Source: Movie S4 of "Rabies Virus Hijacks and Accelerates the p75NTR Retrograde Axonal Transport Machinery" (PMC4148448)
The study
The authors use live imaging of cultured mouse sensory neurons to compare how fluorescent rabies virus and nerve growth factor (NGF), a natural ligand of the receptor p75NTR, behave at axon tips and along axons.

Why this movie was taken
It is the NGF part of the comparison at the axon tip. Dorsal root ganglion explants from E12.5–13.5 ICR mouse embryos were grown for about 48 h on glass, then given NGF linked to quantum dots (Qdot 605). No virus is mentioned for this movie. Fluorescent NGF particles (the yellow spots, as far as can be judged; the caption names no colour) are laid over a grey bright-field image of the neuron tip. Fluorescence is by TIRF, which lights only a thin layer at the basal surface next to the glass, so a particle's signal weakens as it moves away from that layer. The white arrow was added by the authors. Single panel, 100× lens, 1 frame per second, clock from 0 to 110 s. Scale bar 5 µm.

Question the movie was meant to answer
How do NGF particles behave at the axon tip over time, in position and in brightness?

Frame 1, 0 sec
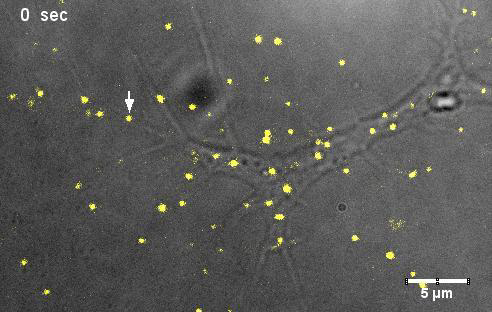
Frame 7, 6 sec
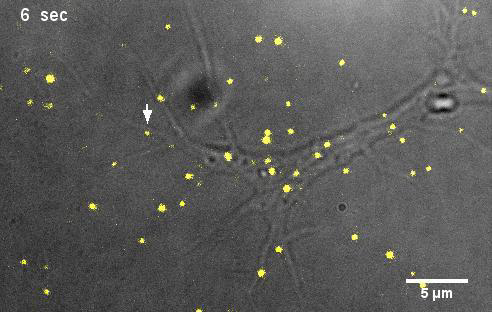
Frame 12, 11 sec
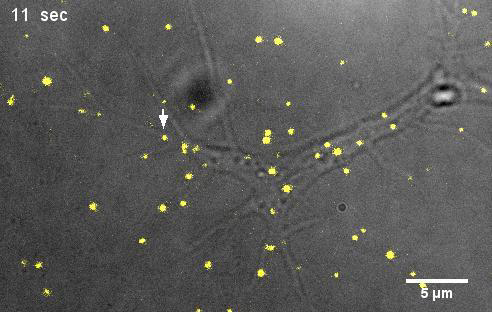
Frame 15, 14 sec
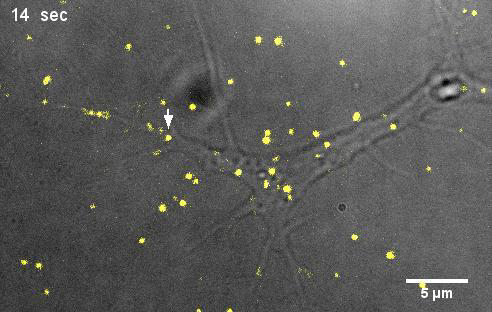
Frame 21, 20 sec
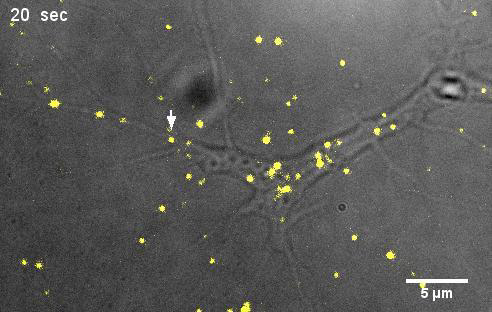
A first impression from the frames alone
One NGF complex switches from reversible jumps to about 75 s of one-way inward drift. Frames: to about 11 s the particle moves inward irregularly with backward slips (about 3.4 µm net). From about 14 to 89 s it creeps roughly 3.7 µm further with no backward step beyond measurement error, while other mobile NGF keeps moving both ways. A granule inside the branch shifts much less, so branch retraction is a poor explanation. Inference: the receptor complex passed from free membrane diffusion to a state coupled to the rearward-moving cytoskeleton, possibly the step that commits ligand to uptake. Established knowledge: retrograde actin flow in sensory growth cones has a similar speed (about 0.08 µm/s, cited in the notes). It is one particle chosen by the authors, so its frequency is unknown.

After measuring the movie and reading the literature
NGF particle jumps, then creeps steadily inward
One NGF particle on one sensory axon tip appears to hop back and forth for about ten seconds and then creeps one way toward the cell for about 75 seconds, a two-step arrival that was already described for NGF in 2005.

NGF must get from the outermost filopodia of a growth cone to where it can be taken up. This movie shows one NGF particle, in one growth cone, doing so in two apparent phases. Nothing in it tests the cause: there is no actin label and no drug.

The firm part is the second phase. From frame 14 to 90 the particle moves 3.66 µm along one line at 0.048 µm/s, with 12 of 76 steps backward and none beyond 0.066 µm, within measurement noise. Automatic linking recovers the run without using the arrow; it is the only one of 58 slow tracks with a comparable inward run. The stage did not drift, and none of 20,000 slow random walks went as far. Random walks with traps were not simulated. The first phase is weaker: about nine steps of up to 1.5 µm, some backward, linked by the authors' arrow, which is missing in frame 5.

Is the particle just dragged by a retracting branch tip? The evidence is mixed. Between frames 15 and 95 the particle moves about 44 px, but the branch-tip region shifts about 7 px in all, and distal filopodia about 0 px after frame 25. Against that, the distal filopodia shifted 4 px inward between frames 15 and 25, matching the particle, and one branch-front measure followed it after frame 50. The same front at a looser threshold, and a second detector, did not follow. The particle ends close to the blunt tip. Rearward actin flow fits speed, direction and persistence best, about 65%; tip retraction keeps about 20%. That the drift commits NGF to uptake is untested.

The paper says particles anchor and travel 'for a few seconds' before internalising. Its NGF figure plots brightness, not path. It does plot six directed tracks for virus with p75NTR. In that movie I found 2 of 25 virus tracks above 1 µm; in the virus-only movie none of 4 exceeded 0.5 µm.

The literature settles novelty. A review reports that single NGF molecules on chick sensory growth cones first diffuse, then move rearward by actin at about 4 µm/min, proposed to precede uptake (describing Tani and colleagues, 2005, which I could not read). Papillomavirus on HeLa filopodia makes the same switch at 2.2 µm/min, with drug tests. What is left is one more example, in mouse and with a probably multivalent dot: an illustration of a known process.

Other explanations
1. Carried by a retracting or thinning branch tip (about 20% as main cause; a contribution after frame 45 is quite possible). For: at the stricter threshold a bright front 6 px off the track went from -2 to +27 px between frames 50 and 95 while the particle went from -1 to +22, and the particle sits close to the blunt tip in raw crops. Against: at the looser threshold the same front jumps instead of following; a second segmentation gave r from -0.59 to +0.14; whole-region shifts are small. Both front detectors are unstable, so this is unresolved. The granule moved about 0.4 µm along the axis in frames 13-91 versus 3.66 µm for the particle, so the first reader's comparison is right in size, but about 0.6 of 2.5 µm after frame 37, and a granule behind the tip does not exclude tip retraction. Tip retraction may itself be actin-driven.
2. Already internalised, moved by a slow motor (about 7%). For: signal drop near frame 37. Against: far slower than the authors' 'slow' axonal class (boundary 1.01 µm/s) and still visible by TIRF.
3. Diffusion with trapping (about 3%): a plain random walk fails; trapping was not simulated.
4. Other or unknown (about 5%).
SEPARATE CAVEAT on identity in the jump phase (about 15% that some early points are another NGF): only 1 of frames 1-12 had a neighbour within 1.6 µm, but steps reach 1.55 µm at 1 fps and frame 5 has no arrow.
Stage drift: excluded.

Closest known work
NEAREST OPENED: PMC4307343 (2015 review, opened by keyword), summarising Tani et al. 2005 J Neurosci (the original was not available to me and not read). Same: NGF on DRG growth cones first diffuses, then shifts to actin-driven rearward movement toward the centre at about 4 µm/min, proposed to precede uptake. Different: chick and near-monovalent Cy3-NGF there; mouse, probably multivalent Qdot-NGF and 2.9 µm/min here. Left as new: only one further example with another species and probe.
PMC2518865 (opened): papillomavirus particles on HeLa filopodia switch from diffusive to directed motion, the reverse never seen when unperturbed, at 2.2 µm/min (n = 242), matched to actin flow and stopped by blebbistatin and cytochalasin; different ligand and cell.
PMC4148448 (source, opened): directed inward tracks for virus with p75NTR.
PMC9008462 and PMC8708879 (opened by keyword): neurotrophin or receptor tracking, nothing on growth-cone flow in the passages returned. PMC3281045 and PMC2825272: seen in search only.

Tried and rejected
A fixed-gate tracker lost the particle after frame 4; replaced by local centroids around arrow anchors. Two automatic branch-front detectors disagreed and were unstable, so neither is used as proof. A weak spot at frames 96-101 lies 6 px (0.5 µm) below the last position and cannot be assigned; 'internalised' versus blinked, lost or displaced stays open. Not run: random walk with traps; direction statistics of other mobile NGF; a higher frame rate, actin label and drugs are not available in these data.

